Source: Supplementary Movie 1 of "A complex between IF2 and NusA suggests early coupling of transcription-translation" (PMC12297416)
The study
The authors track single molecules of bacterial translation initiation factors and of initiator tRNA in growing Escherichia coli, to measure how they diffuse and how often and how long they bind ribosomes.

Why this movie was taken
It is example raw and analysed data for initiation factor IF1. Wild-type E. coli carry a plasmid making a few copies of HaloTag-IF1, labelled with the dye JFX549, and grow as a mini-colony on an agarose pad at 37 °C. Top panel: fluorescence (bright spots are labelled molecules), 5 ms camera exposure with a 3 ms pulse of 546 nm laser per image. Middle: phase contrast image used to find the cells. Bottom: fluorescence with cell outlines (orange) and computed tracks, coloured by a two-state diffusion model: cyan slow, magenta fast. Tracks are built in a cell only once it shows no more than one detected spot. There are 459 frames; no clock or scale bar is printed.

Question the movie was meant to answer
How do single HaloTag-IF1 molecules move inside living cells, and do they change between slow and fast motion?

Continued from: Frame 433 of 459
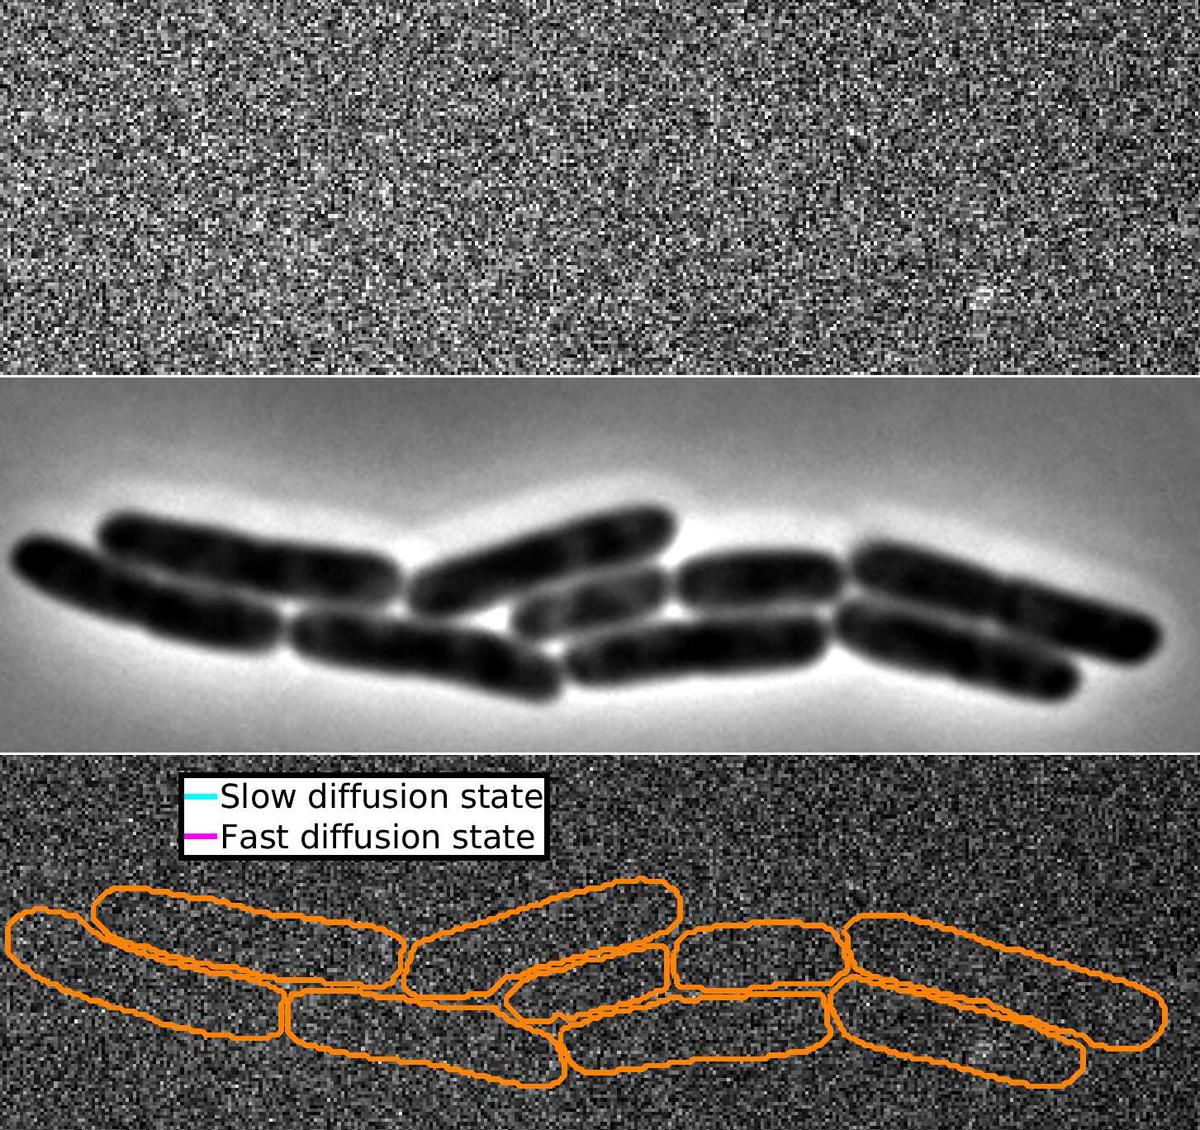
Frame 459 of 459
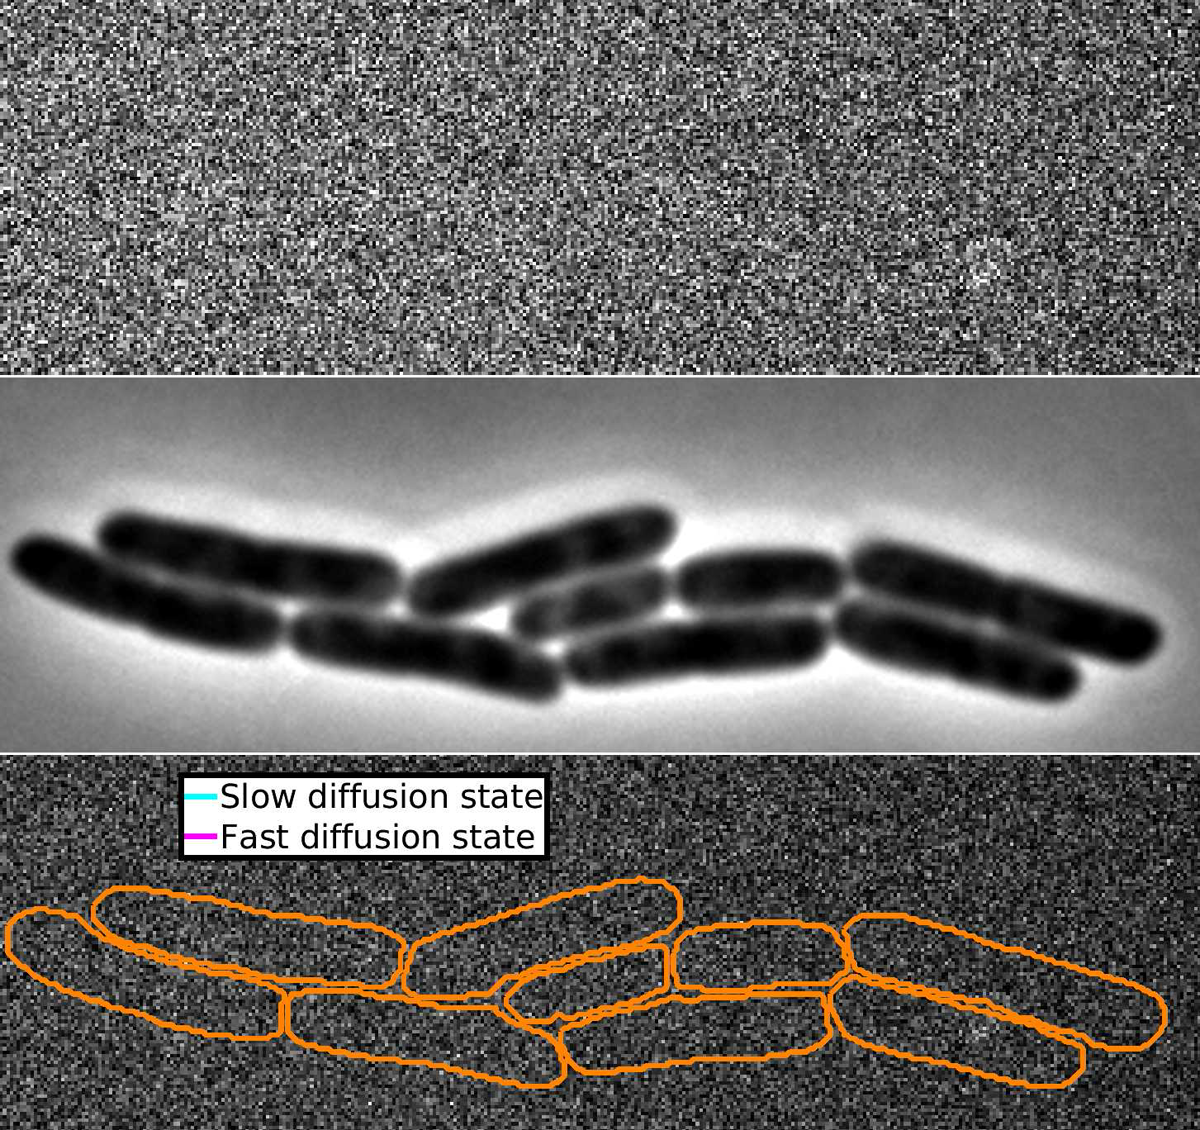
The last visible IF1 keeps exploring its cell as a mostly unbound factor would. In the lower right-hand cell, it moves from beyond mid-cell into the far polar region over about twenty images, shifting between the walls on the way. A tiny fast track appears near the outer wall and soon ends, so the model now briefly agrees with my reading of this molecule as mobile. IF1 is compact near the pole, yet four images later it lies back toward mid-cell beside the shared wall, faint and spread, so any 30S encounter there was short.

Over the whole movie, tracked IF1 is mainly fast. Three short slow tracks were drawn: in the short, pale cell, in the lower left cell, and on the brief hold in the lower right-hand cell. I saw no continuous track switch between fast and slow, but IF1 in the lower right-hand cell visibly moved in, held for about seven images and moved on. That fits mostly free IF1 making brief ribosome encounters, but these few molecules, lost to bleaching and broken tracks, cannot give a binding frequency or lifetime; that needs many cells.

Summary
Each new protein in *E. coli* starts on a 30S subunit. From other work (PMC4611024), IF1 binds the 30S A site, helps select initiator tRNA, and leaves around 50S joining. A free HaloTag-IF1 should therefore move fast and a ribosome-bound one slowly. The movie prints no clock; if images follow every 5 ms, 459 frames last about 2.3 s.

At frame 1, six of the nine cells hold clear labelled IF1 and a seventh a faint molecule; most have too many to track. Early tracks split: IF1 in the short, pale cell is drawn slow and stays in a small patch until it disappears around frames 29-31, while other molecules wander fast. A second slow molecule holds still in the lower left cell from frame 30 to 47. As label is lost, probably by bleaching, more cells open to tracking. Two shorter holds follow: an untracked molecule in the upper left cell (73-81) and a slow-labelled one in the lower right-hand cell (182-188). By frame 143, one fast molecule has spanned most of its cell. Two clear mobile molecules remain at frame 259, and one faint one at frame 459.

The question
The movie answers this partly. Most tracked IF1 moves fast and at random, turning back, blurring within single pulses and exploring much of a cell. Three tracks are slow, in the short, lower left and lower right-hand cells. In the study's companion movies, labelled 30S is drawn almost wholly slow and IF2 both ways, so the slow class suits ribosome binding. No continuous track changes class. The best sign of switching is in the lower right-hand cell, where IF1 moves in, holds for about seven images (near 35 ms) and moves on, although only the hold is tracked. In the lower left cell, fast IF1 is lost at frame 27, then a still spot appears at the same place. Encounters lasting an image or two could be hidden.

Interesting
1. The slow molecules differ. The short cell's IF1 creeps over its first twenty images at roughly 0.1 µm²/s, assuming 80 nm pixels as in an earlier study with a similar pipeline, where mRNA-bound ribosomal subunits moved about as fast (PMC8986856). The lower left one does not measurably move, and a spot on that cell's outer pole flickers at one fixed point for most of the movie. The lower left molecule may therefore be stuck dye rather than IF1 on a 30S subunit. Confidence is low. Test: image free dye, and a HaloTag-IF1 mutant unable to bind 30S.

2. IF1 lingers in one cell region for tens of images, near a pole (frames 109-158 and 178-262) and at mid-cell (about 268-310). A freely diffusing particle simulated in a cell this long stays in one half for 50-235 images at its longest, so chance suffices; repeated brief 30S encounters remain possible. Test: compare residence in many cells, imaging ribosomes and nucleoid together.

3. The lower right-hand cell's molecule looks faint throughout yet outlasts the others. The background is also dimmer on that side, so weaker laser light could explain both; defocus or chance may contribute. I favour an optical cause, moderately. Test: map illumination and track HaloTag alone.

